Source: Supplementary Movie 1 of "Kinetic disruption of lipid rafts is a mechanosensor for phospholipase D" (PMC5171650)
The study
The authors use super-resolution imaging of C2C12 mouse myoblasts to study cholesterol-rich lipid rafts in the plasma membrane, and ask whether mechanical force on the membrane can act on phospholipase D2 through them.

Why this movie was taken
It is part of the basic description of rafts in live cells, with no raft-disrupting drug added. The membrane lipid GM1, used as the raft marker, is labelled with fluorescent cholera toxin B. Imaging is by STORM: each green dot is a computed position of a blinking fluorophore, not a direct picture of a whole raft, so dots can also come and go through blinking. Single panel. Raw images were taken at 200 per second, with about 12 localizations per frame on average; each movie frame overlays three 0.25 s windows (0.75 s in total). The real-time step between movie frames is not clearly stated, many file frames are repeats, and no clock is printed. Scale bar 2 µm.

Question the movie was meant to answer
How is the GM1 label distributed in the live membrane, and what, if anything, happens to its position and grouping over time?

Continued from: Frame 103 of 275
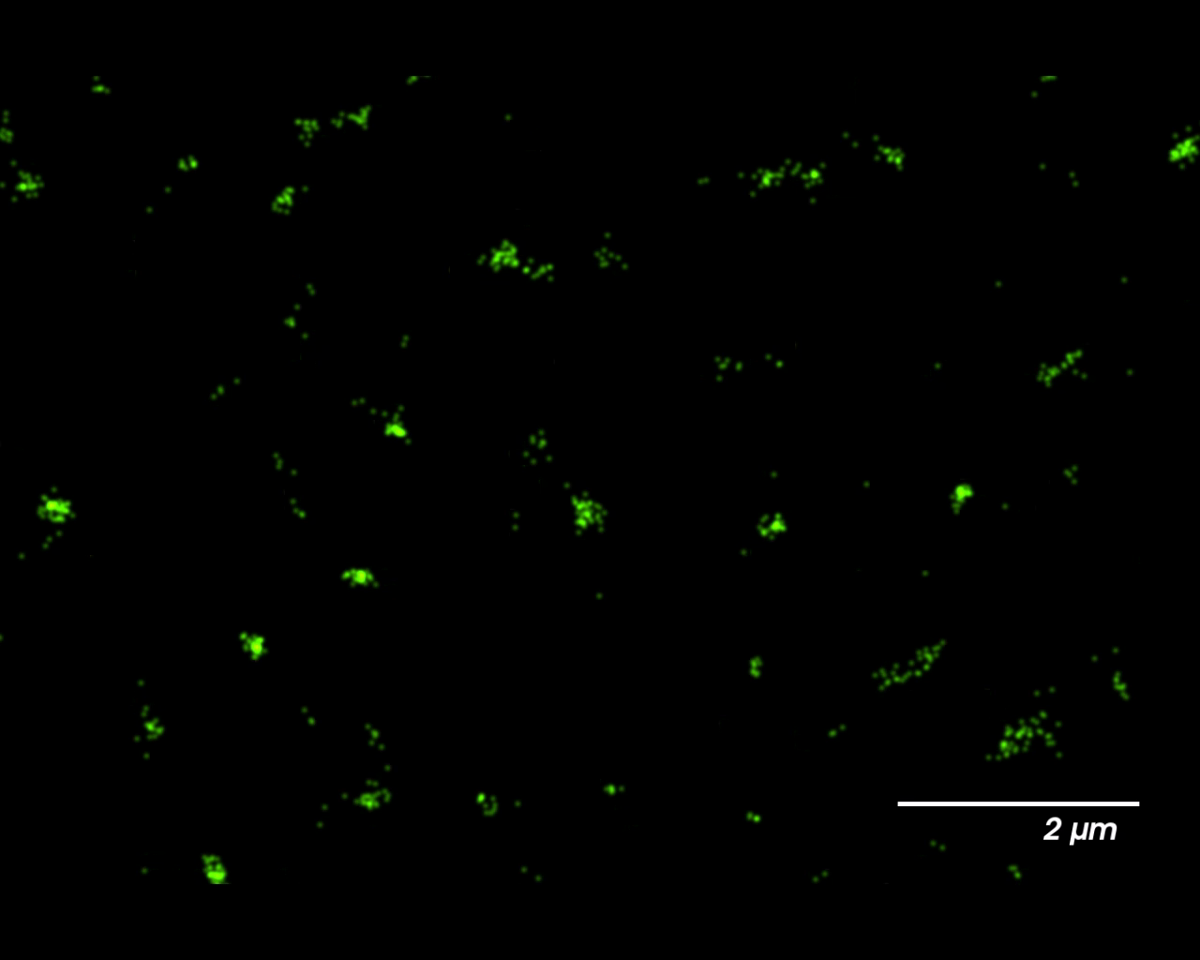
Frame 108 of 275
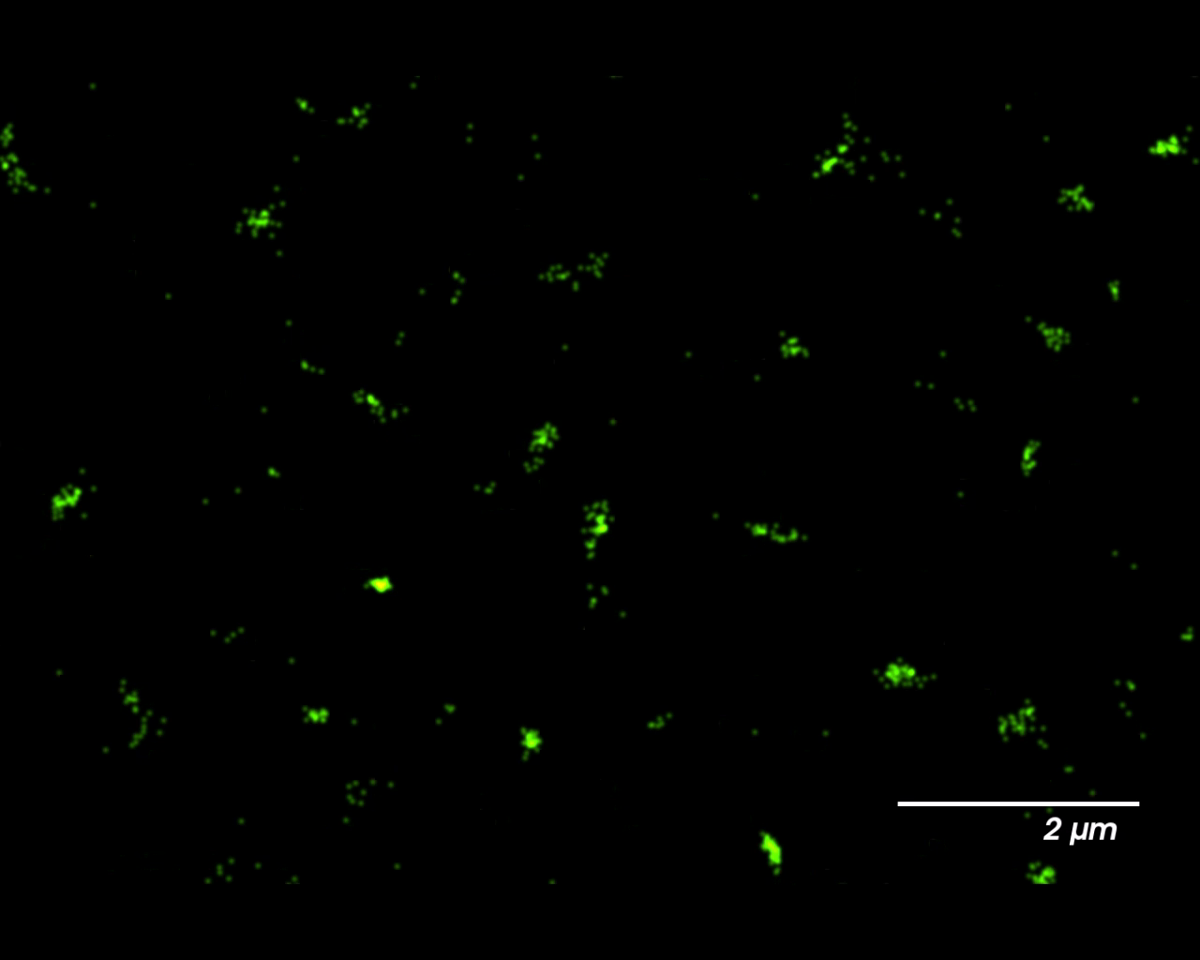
The myoblast's GM1 domains make short shifts whose order is visible, which favours real movement over blinking. At the upper left, a compact domain stretches into a streak, then regathers at its far end, about 0.3 µm away. Left of centre, dots first line the route, then the densest label shifts about 0.3 µm along it.

Two longer jumps are not convincing. A tight domain at the right and another at the lower left vanish as label gathers 0.6 to 0.8 µm away. No connecting trail appears, and groups lie close enough together that such pairings are expected by chance, so separate domains blinking off and on explain both.

At the upper right, the linked clumps and their neighbour again become a streak, then gather mainly between the old sites. This repeat suggests a shared confinement zone in which domains meet reversibly, or one shuttles, rather than lasting fusion.

Capture continues at the bottom, where sparse label forms a streak and then a tight group. The central domain stretches downward but stays near its site.

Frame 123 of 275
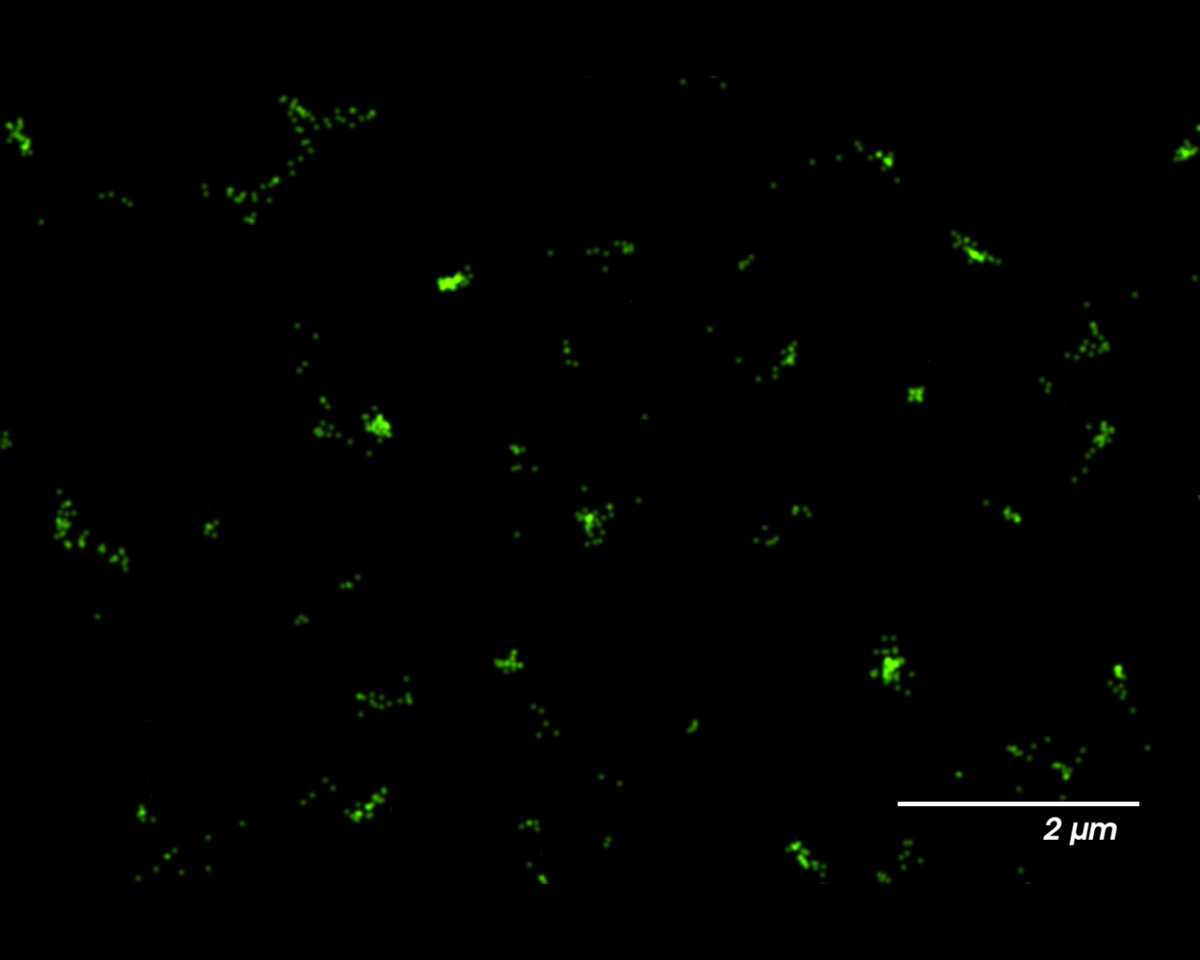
The myoblast's GM1 domains are losing and gaining confinement side by side, and some confined states now outlast several neighbouring changes. At the left, a long-compact domain loosens to a cloud, then stretches into a trail about 0.6 µm long. Near the top left, a streak first gains a sparse line of dots leading to a small separate cluster, then opens into a branching line about 1.5 µm from end to end. The first order fits escape along accessible membrane between barriers; the second fits escape too, or two neighbours whose paths meet, and blinking fluorophores may exaggerate both.

Capture continues too: two loose groups left of the centre tighten and stay put, whereas one above the central domain tightens only briefly before almost vanishing. The central domain splits loosely, re-compacts and loosens again at its site.

The very dense group below and left of it collapses to a few dots, then disappears without a trail, so bleaching, dark fluorophores or internalization are as plausible as escape. At the lower right, two groups share an arc, then thin into separate clumps, again arguing against lasting fusion.

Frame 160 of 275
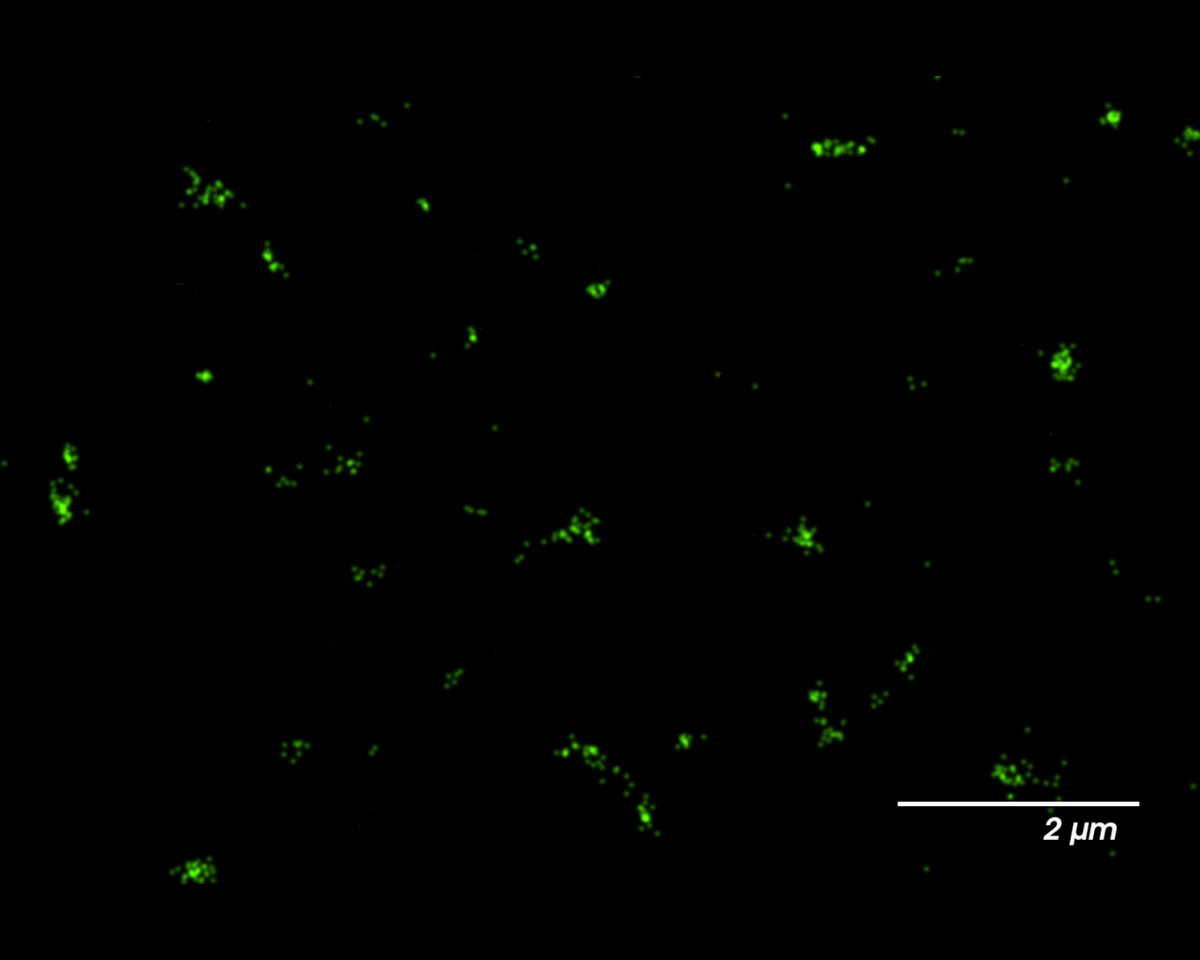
The myoblast's GM1 domains recover from several apparent escapes, so a spread-out state need not mean leaving for good. At the left, the trailing domain tightens near the far end of its trail, then regathers about 0.4 µm back, near its old site, and stays largely there. That order favours excursion and return within a confinement zone.

The branching line near the top left, which I read as an escape, first becomes one continuous curve over 1.5 µm long, then resolves into two groups about 1.2 µm apart that stay separate through most of the interval; neighbours with overlapping paths now fit better.

Below the central domain, a curved trail condenses at its lower end, holds briefly, thins, and is followed by an arc nearly 1 µm long, as in capture and release, though a second domain may supply the far end. The central domain re-compacts, then loosens with a side trail.

One right-hand site goes from dense to sparse, dense and sparse again almost in place, which fits either a reused trap or blinking.

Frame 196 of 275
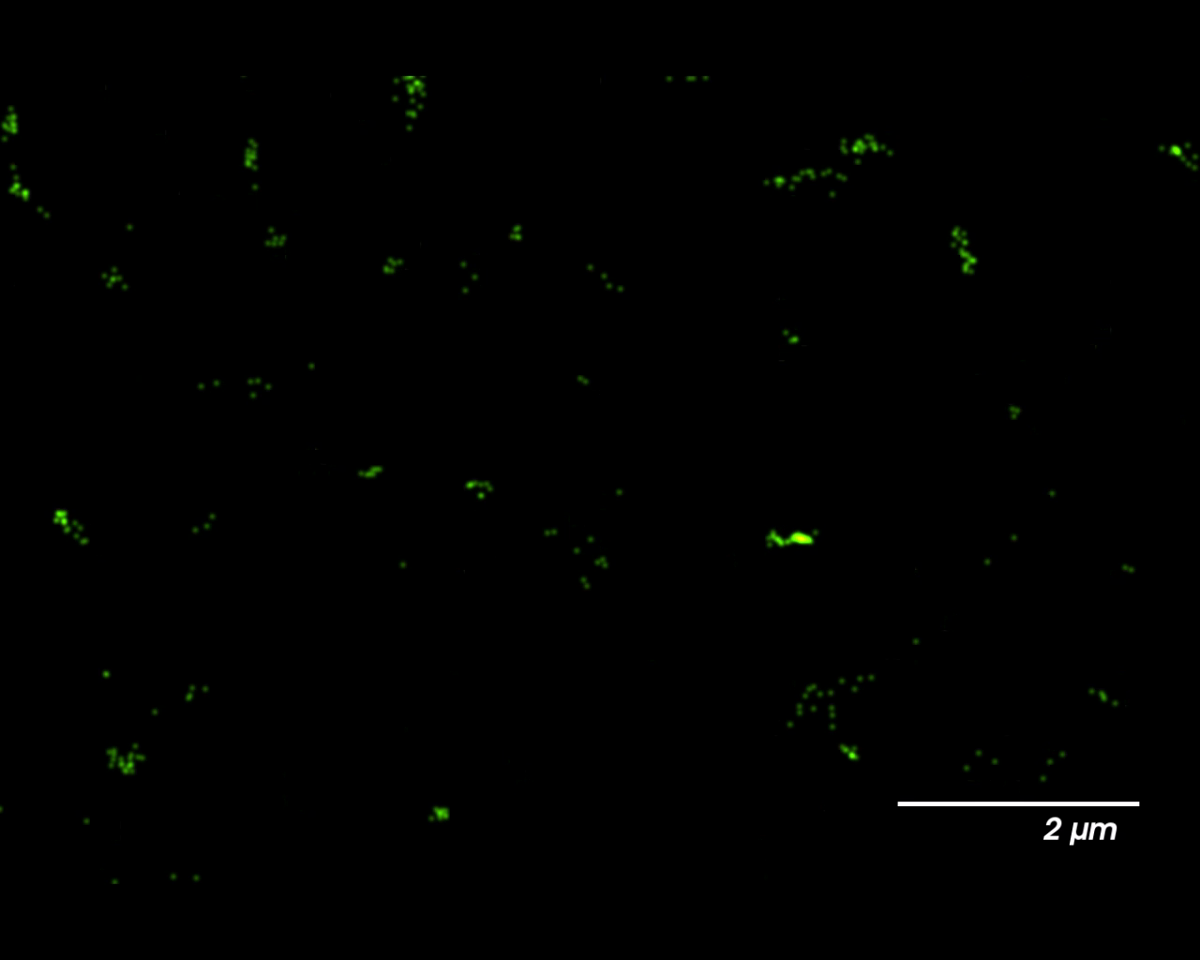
A GM1 domain held near the centre since the start of the recording finally loses confinement. It compacts, elongates and re-compacts at its site, then opens within one step into a loose cloud, which thins to a sparse arc and a few scattered dots. Spreading before loss suggests weakening barriers and escape, though bleaching or dark fluorophores may add to it; its long residence was not permanent anchoring.

The right-hand domain loosens in order too, from dense group to ring to sparse dots. Below that domain, the lower-right patch condenses, spreads, condenses and spreads again, ending almost empty.

Capture continues. At the upper right, a few dots gather loosely, tighten into a compact group, then begin stretching in place. The centre-right site empties almost completely, then refills densely within about 0.1 µm: a reused trap, or the same stationary domain blinking. The left domain, held about as long as the central one, also loosens and re-tightens near its site. Near the top, a streak becomes an arc about 1 µm long and then two groups, fitting neighbours with overlapping paths. I see no lasting merger.

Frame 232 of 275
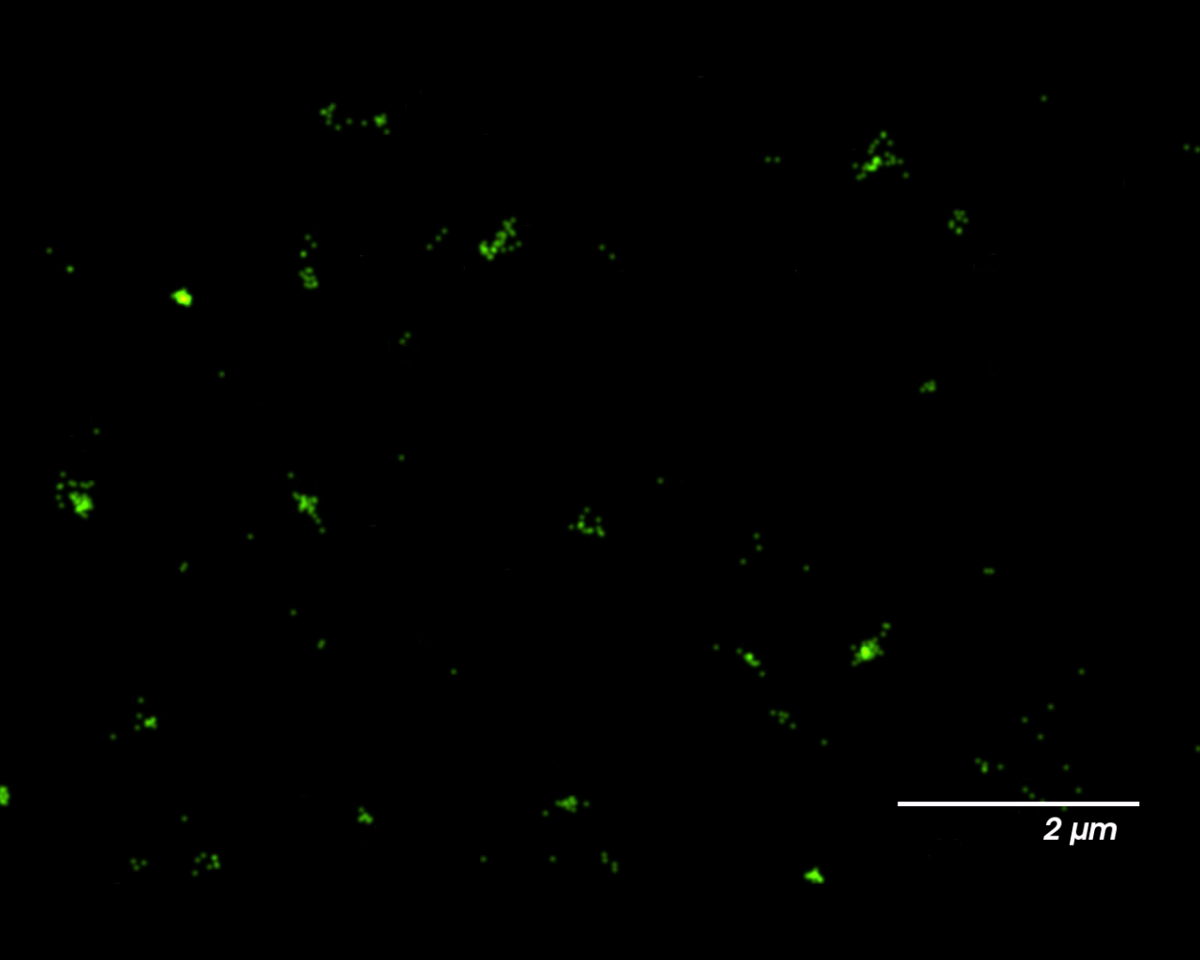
The myoblast's membrane keeps capturing and releasing GM1 domains, while the left one stays confined throughout. It sheds the trail it had, re-tightens, and holds within about 0.2 µm while its neighbours reorganize; only now does a loose halo surround it. Its trap is probably stronger or deeper, though nothing here identifies the barrier.

The emptied central site is refilled. A compact group gathers about 0.4 µm beside it, stretches and thins; label then re-forms as a tight group within about 0.1 µm of the old site. That soon fades, a curved line about 1.4 µm long crosses the site, and a loose group remains. Recapture fits, but so would a newcomer or returning fluorophores.

The dense centre-right domain scatters, stretches and thins, yet regathers about 0.2 µm from its site before it finally unravels to a few dots, so dispersal and blinking cannot be separated there. Around the lower-right patch, two groups become joined by a broken line about 1.7 µm long, which falls back into clumps at the next step; overlapping neighbours or a membrane fold could draw it. To the left of that patch, a loose arc condenses, then loosens and thins, while a sparse streak to its upper right tightens almost in place, as in capture. A tight group at the lower centre loosens, then vanishes without a trail. I see no lasting merger.

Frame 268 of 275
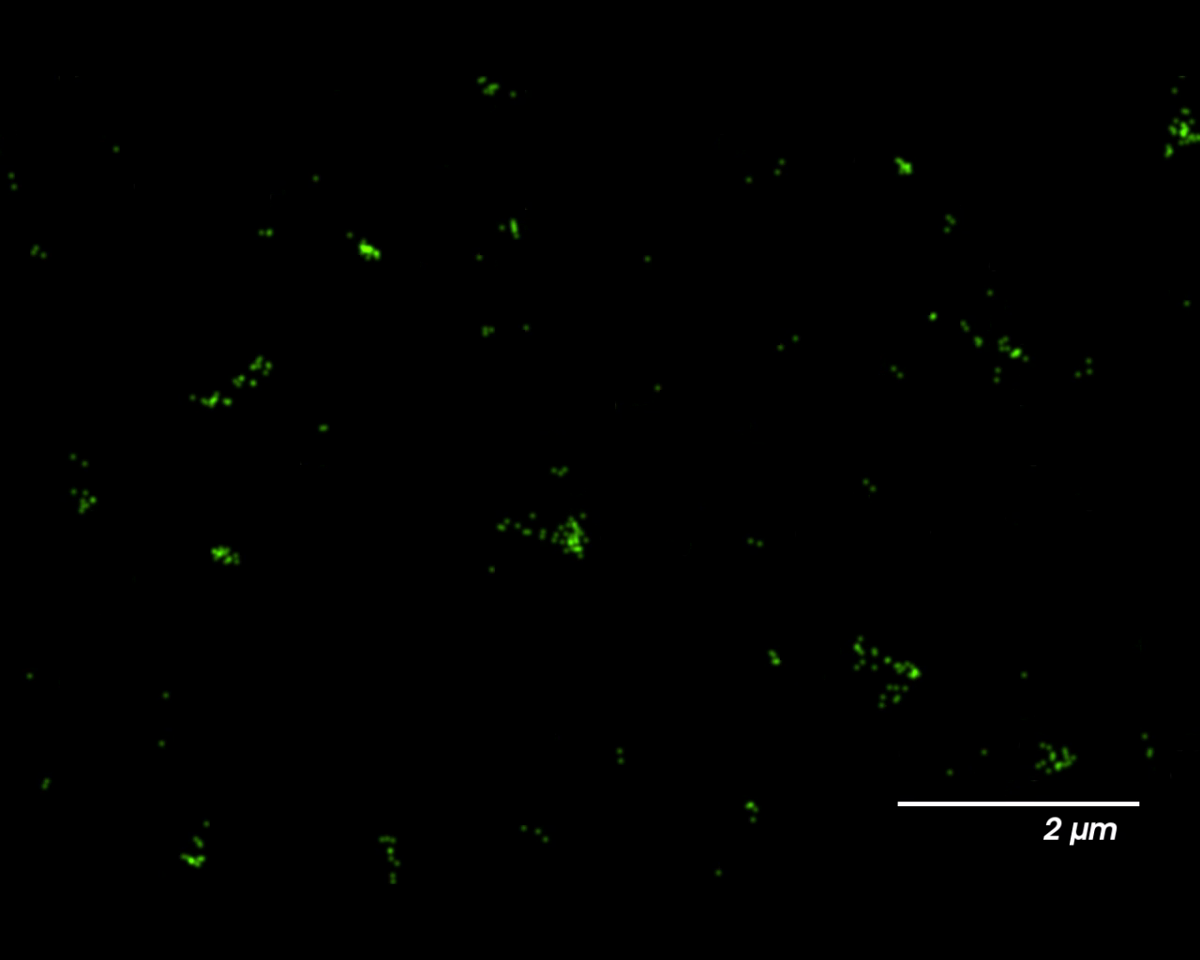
The myoblast's membrane still catches and releases GM1 domains side by side, but it now shows far less label: the signal is about a third of that at the start and dense groups have fallen from nearly forty to about fifteen. Bleaching probably explains most of this loss, with label leaving the imaged membrane a possible contributor. Even the left domain now gives way. It tightens once more, drops to a few dots, regathers loosely at its site, then empties before sparse label returns there, so the deeper trap I proposed was no permanent anchor, unless its fluorophores simply failed.

At the old central site, a loose group tightens, stretches sideways and thins to a sparse line. Meanwhile a dense group about 0.8 µm above trails dots toward it. The upper site then nearly empties as the central one refills; the trail favours a neighbour moving in, though alternate blinking could mimic it.

At the lower centre-right, the domain re-tightens, shifts about 0.4 µm, then spreads across old and new positions, as if barriers between adjoining compartments were leaky. The lower-right patch condenses and loosens while wandering within about half a micrometre, supporting a wide confinement zone. Left of centre, a scatter tightens, then vanishes, its fate unclear. I see no lasting merger.

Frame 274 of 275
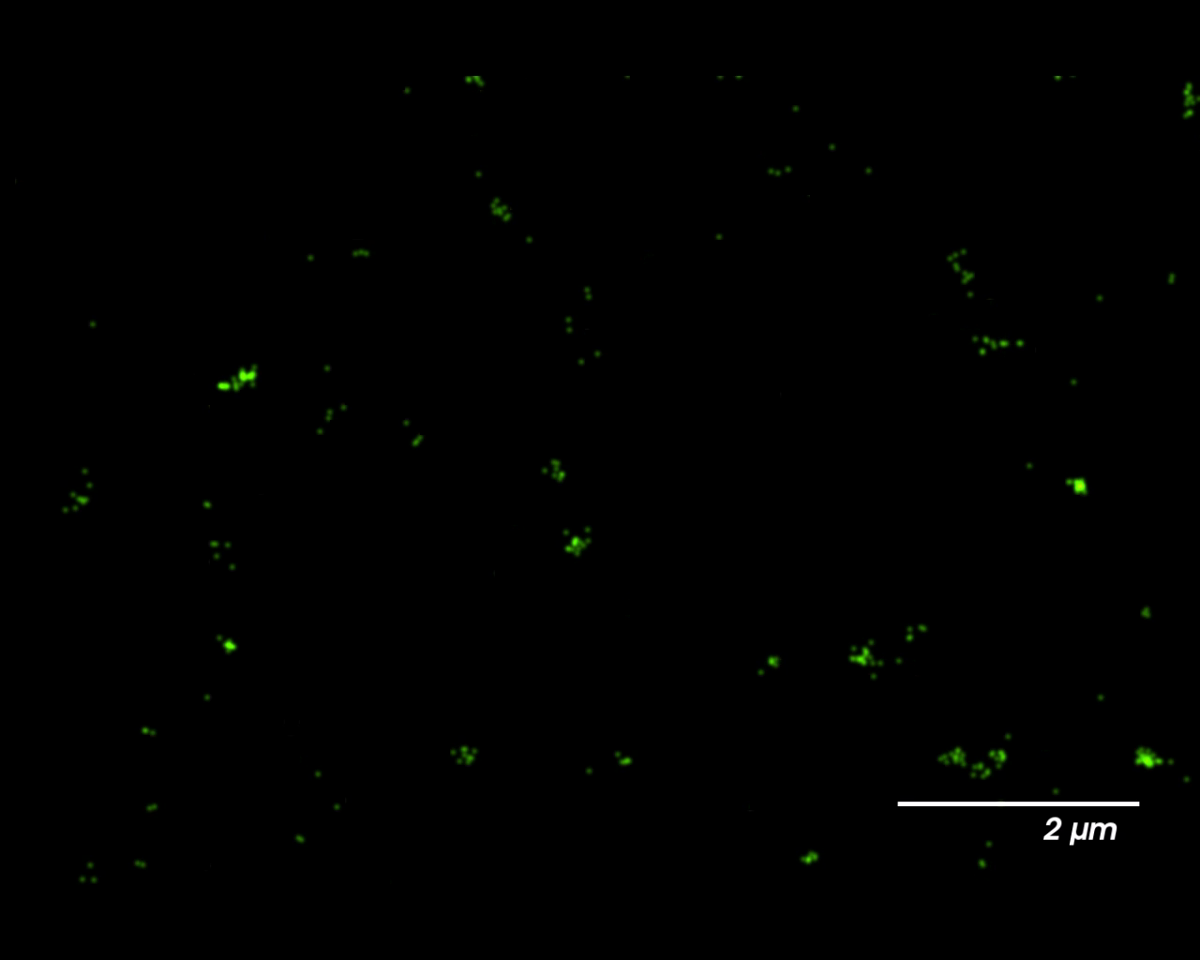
The myoblast's GM1 domains are still being caught and released as the recording ends. Left of centre, a streak condenses into one compact group, then opens into two tight clumps about 0.2 µm apart, so one domain probably reorganized within its trap. At the right, an empty site gains a few dots and then a dense group in place, as in capture, though renewed blinking would look alike. The upper-left domain instead tightens first, then collapses to a few dots with no trail, so its fate stays open. The central site loses its side trail, thins and refills.

The lower-right patch empties as groups grow about 0.8 µm to either side, one of them where a few dots already lay. Division or neighbours brightening could explain this, so my single wide confinement zone is less secure.

Across the movie, GM1 stays clustered while individual groups keep changing. The signal at the end is about 70% lower than at the start, but the remaining label is still mostly in dense groups, so whole groups have been lost, probably largely by bleaching, rather than GM1 spreading evenly. This fits transient, leaky confinement without lasting merger, but the movie cannot identify the barriers.

